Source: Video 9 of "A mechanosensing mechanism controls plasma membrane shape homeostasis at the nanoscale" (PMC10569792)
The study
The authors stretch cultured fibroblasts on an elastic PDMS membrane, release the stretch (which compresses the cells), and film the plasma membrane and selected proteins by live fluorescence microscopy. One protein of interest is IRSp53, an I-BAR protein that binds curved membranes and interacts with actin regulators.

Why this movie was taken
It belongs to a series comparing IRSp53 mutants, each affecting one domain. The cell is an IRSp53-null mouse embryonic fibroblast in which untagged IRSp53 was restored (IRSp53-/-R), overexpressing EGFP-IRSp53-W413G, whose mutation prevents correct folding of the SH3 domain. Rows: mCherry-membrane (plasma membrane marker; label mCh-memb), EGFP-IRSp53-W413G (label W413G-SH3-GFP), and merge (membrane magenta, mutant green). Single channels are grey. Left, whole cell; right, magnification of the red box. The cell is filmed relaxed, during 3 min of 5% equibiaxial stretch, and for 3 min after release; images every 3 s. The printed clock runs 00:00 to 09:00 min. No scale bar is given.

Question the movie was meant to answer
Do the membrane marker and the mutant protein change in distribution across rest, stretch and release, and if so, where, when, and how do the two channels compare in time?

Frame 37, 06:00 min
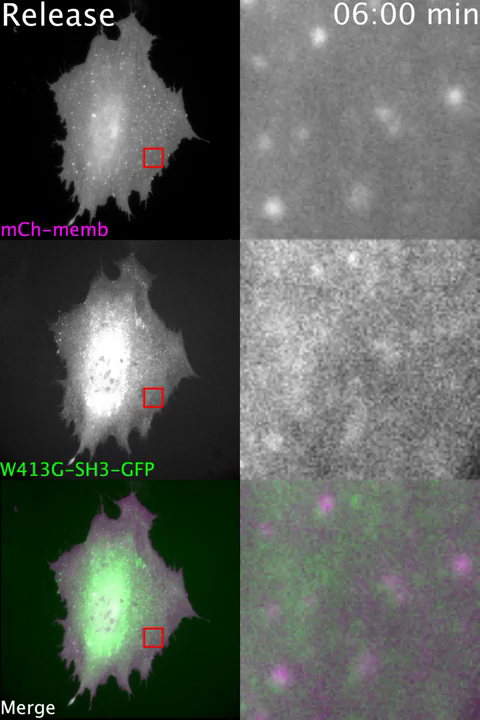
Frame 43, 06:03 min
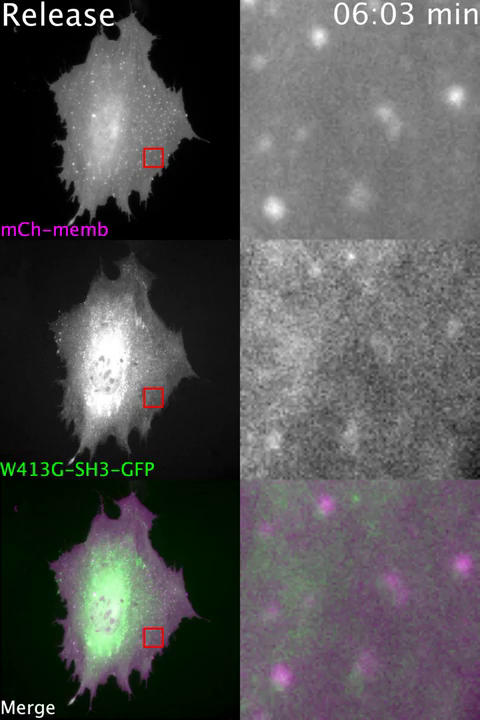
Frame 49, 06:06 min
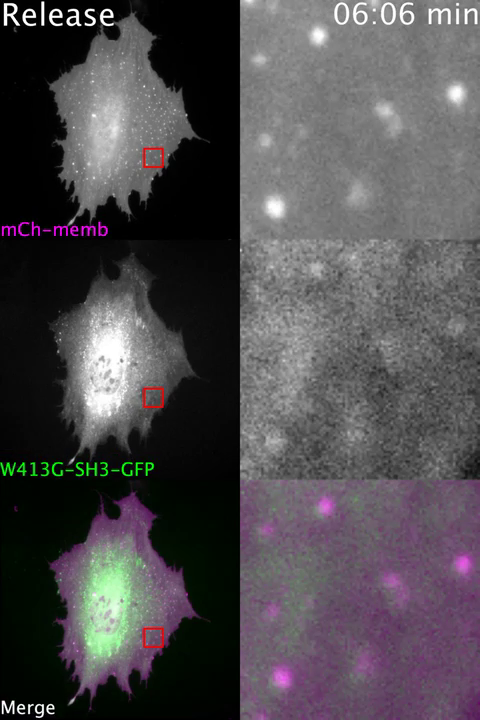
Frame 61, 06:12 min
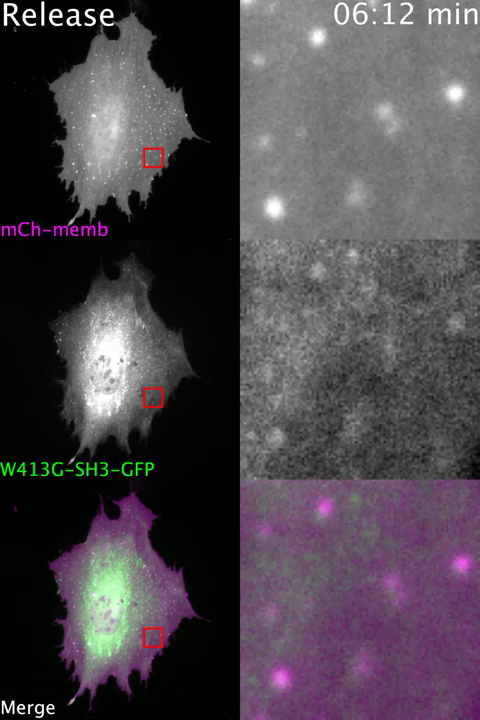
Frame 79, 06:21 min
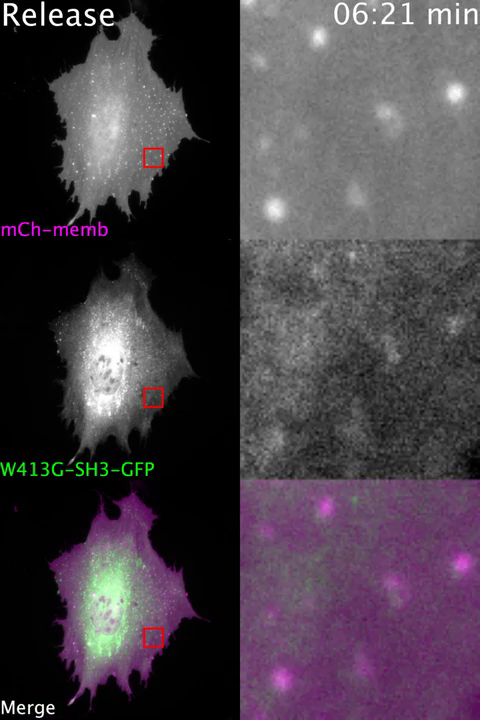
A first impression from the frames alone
The tail's far swelling lies where a small bud had faded earlier. Seen: from 06:00 to about 06:12 a weak bud lies to one side of the large bud farthest from the side tip, then fades into the lamella. From about 07:42 that large bud grows a tail, and the swelling at the tail's far end, which survives as a separate spot after 08:36, sits at nearly the same site by eye. The notes treat the tail as extending into plain lamella and do not link the two. Inference: the membrane may reuse a pre-weakened or weakly attached cortical site, the first bud may never have been fully resorbed, or the tubule may be a channel joining two stores. If so, the remnant would be a returning bud and not a product of scission. Chance overlap is possible with this few buds.

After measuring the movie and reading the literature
Membrane tail stops beside a vanished bud
In one event, after a stretched cell is released, a membrane bud grows a thin tail whose tip reaches the spot where a small bud had vanished about a minute earlier, but the blob the tail leaves behind sits about one bud-width away, so reuse of the same site is not shown.

When the stretch is released, excess membrane gathers into buds that the cell then flattens. The first reader noticed that one large bud later grows a tail, and that the swelling at its far end seemed to lie where a small bud had faded. If so, the membrane might return to a weakened site.

The test that would decide this, stretching one cell twice and matching bud sites, cannot be made with these movies. What remains is one event in one cell.

The event is real. The weak bud is well above noise at first, is lost at about 45-60 s (later than the reader's 12 s), and its site stays at background until the tail arrives at about 105-115 s. The tail grows out from the large bud, and at 126-141 s its tip lies over or slightly beyond the old bud's centre. It then pulls back, and its end becomes a separate bead with no visible link.

The bead does not lie on the old site. Their centres are 12.3 px apart, about one bud-width (10.9 and 12.1 px). Registration on several neighbours leaves 11.8-13.7 px; following only the nearest bud would leave about 9. The reader's refutation limit is met by most estimates but not all. The bead's own position was empty early on.

A match this loose is cheap: 14-26% of the points the tail could reach lie as close to some faded bud. Two measurements favour the reader. The tip's reach over the old bud is about a 1% event for random placements, although about a fifth of rotations do as well and the test was chosen afterwards. And a weak residue, about three control SD, remains at the old site late on. Against that, none of five other movies shows a returning bud; the one hit, in video 8, was tracked back to a drifting bud.

The best account is a tubule drawn from a resorbing bud, whose tip retracts to leave a bead. What drives or stops it is untested. Tubules growing from stretch reservoirs, and standing reservoirs acting as seeds, were reported in 2015 (PMC4490354). The source paper describes progressive flattening, says that signs of scission were never observed, and shows no tail in any figure of this experiment. The bead looks separate, but a thread below detection could remain, so scission is neither proved nor excluded. A short memory of bud sites stays possible at about one in ten.

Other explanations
1. Site reuse at a weak cortical attachment, about 12%. For: tip over the early bud at full reach; weak late residue there; seeding known in this field. Against: bead 12.3 px away; bead site empty early; 0 of 5 other movies show a return.
2. First bud never fully resorbed, about 3%. For: a remnant below detection cannot be excluded. Against: early site at background 60-105 s, controls ± 1.4.
3. Channel linking two live stores, about 3%. For: the track runs between the two places and near a faint early mark at (52,150). Against: the far end had no detectable membrane, growth was one-way.
4. Unrelated vesicle, fold or out-of-focus object, about 7%. For: one widefield event. Against: the tail end passes smoothly into the bead at 141-156 s.
5. Drift hides an exact match (would feed rival 1). For: buds move up to 16 px in 180 s, unevenly; nearest-bud extrapolation lowers the distance to about 9 px. Against: affine fits predict almost no shift here; the early bud itself moved slightly away from the bead site.
6. Frame repeats or display scaling: repeats are 6-frame holds and were averaged; scaling cannot move a spot.

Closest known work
PMC4490354 (Kosmalska 2015; passages opened; its figures and movies not seen). Same: tubules seen to grow dynamically from reservoirs after stretch release; ATP-dependent reservoir rearrangements during resorption; existing reservoirs act as seeds for later membrane storage. Differs: tubules reported above 12% stretch, not late after 5%; seeding used reservoirs still present, not one gone for about 40 s. Left as new: one example of late tubule growth, tip retraction and a bead beside a vanished bud, in an SH3-mutant cell after 5% stretch.
PMC10569792 (source; passages opened): bud flattening, no tails.
PMC5532237 (bleb site selection; abstract only): membrane geometry selects bleb sites; different structure and scale.

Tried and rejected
Whole-cell registration: zero shift, but fixed overlay graphics and 12-fold lower scale make it uninformative for the inset. GFP at the early bud and bead: near noise. Membrane budget: the large bud lost about 6,200 units from 96 to 141 s while the tail gained about 9,500, and all buds were dimming, so supply by the large bud is not shown. Lower detection thresholds: only marks of 2.7-3.4 units are added, in video 9 one 32 px, in video 8 two 20-52 px, from an early bud; too weak to use. A faint late mark near (95,144), with no early bud close by, was likewise not counted.

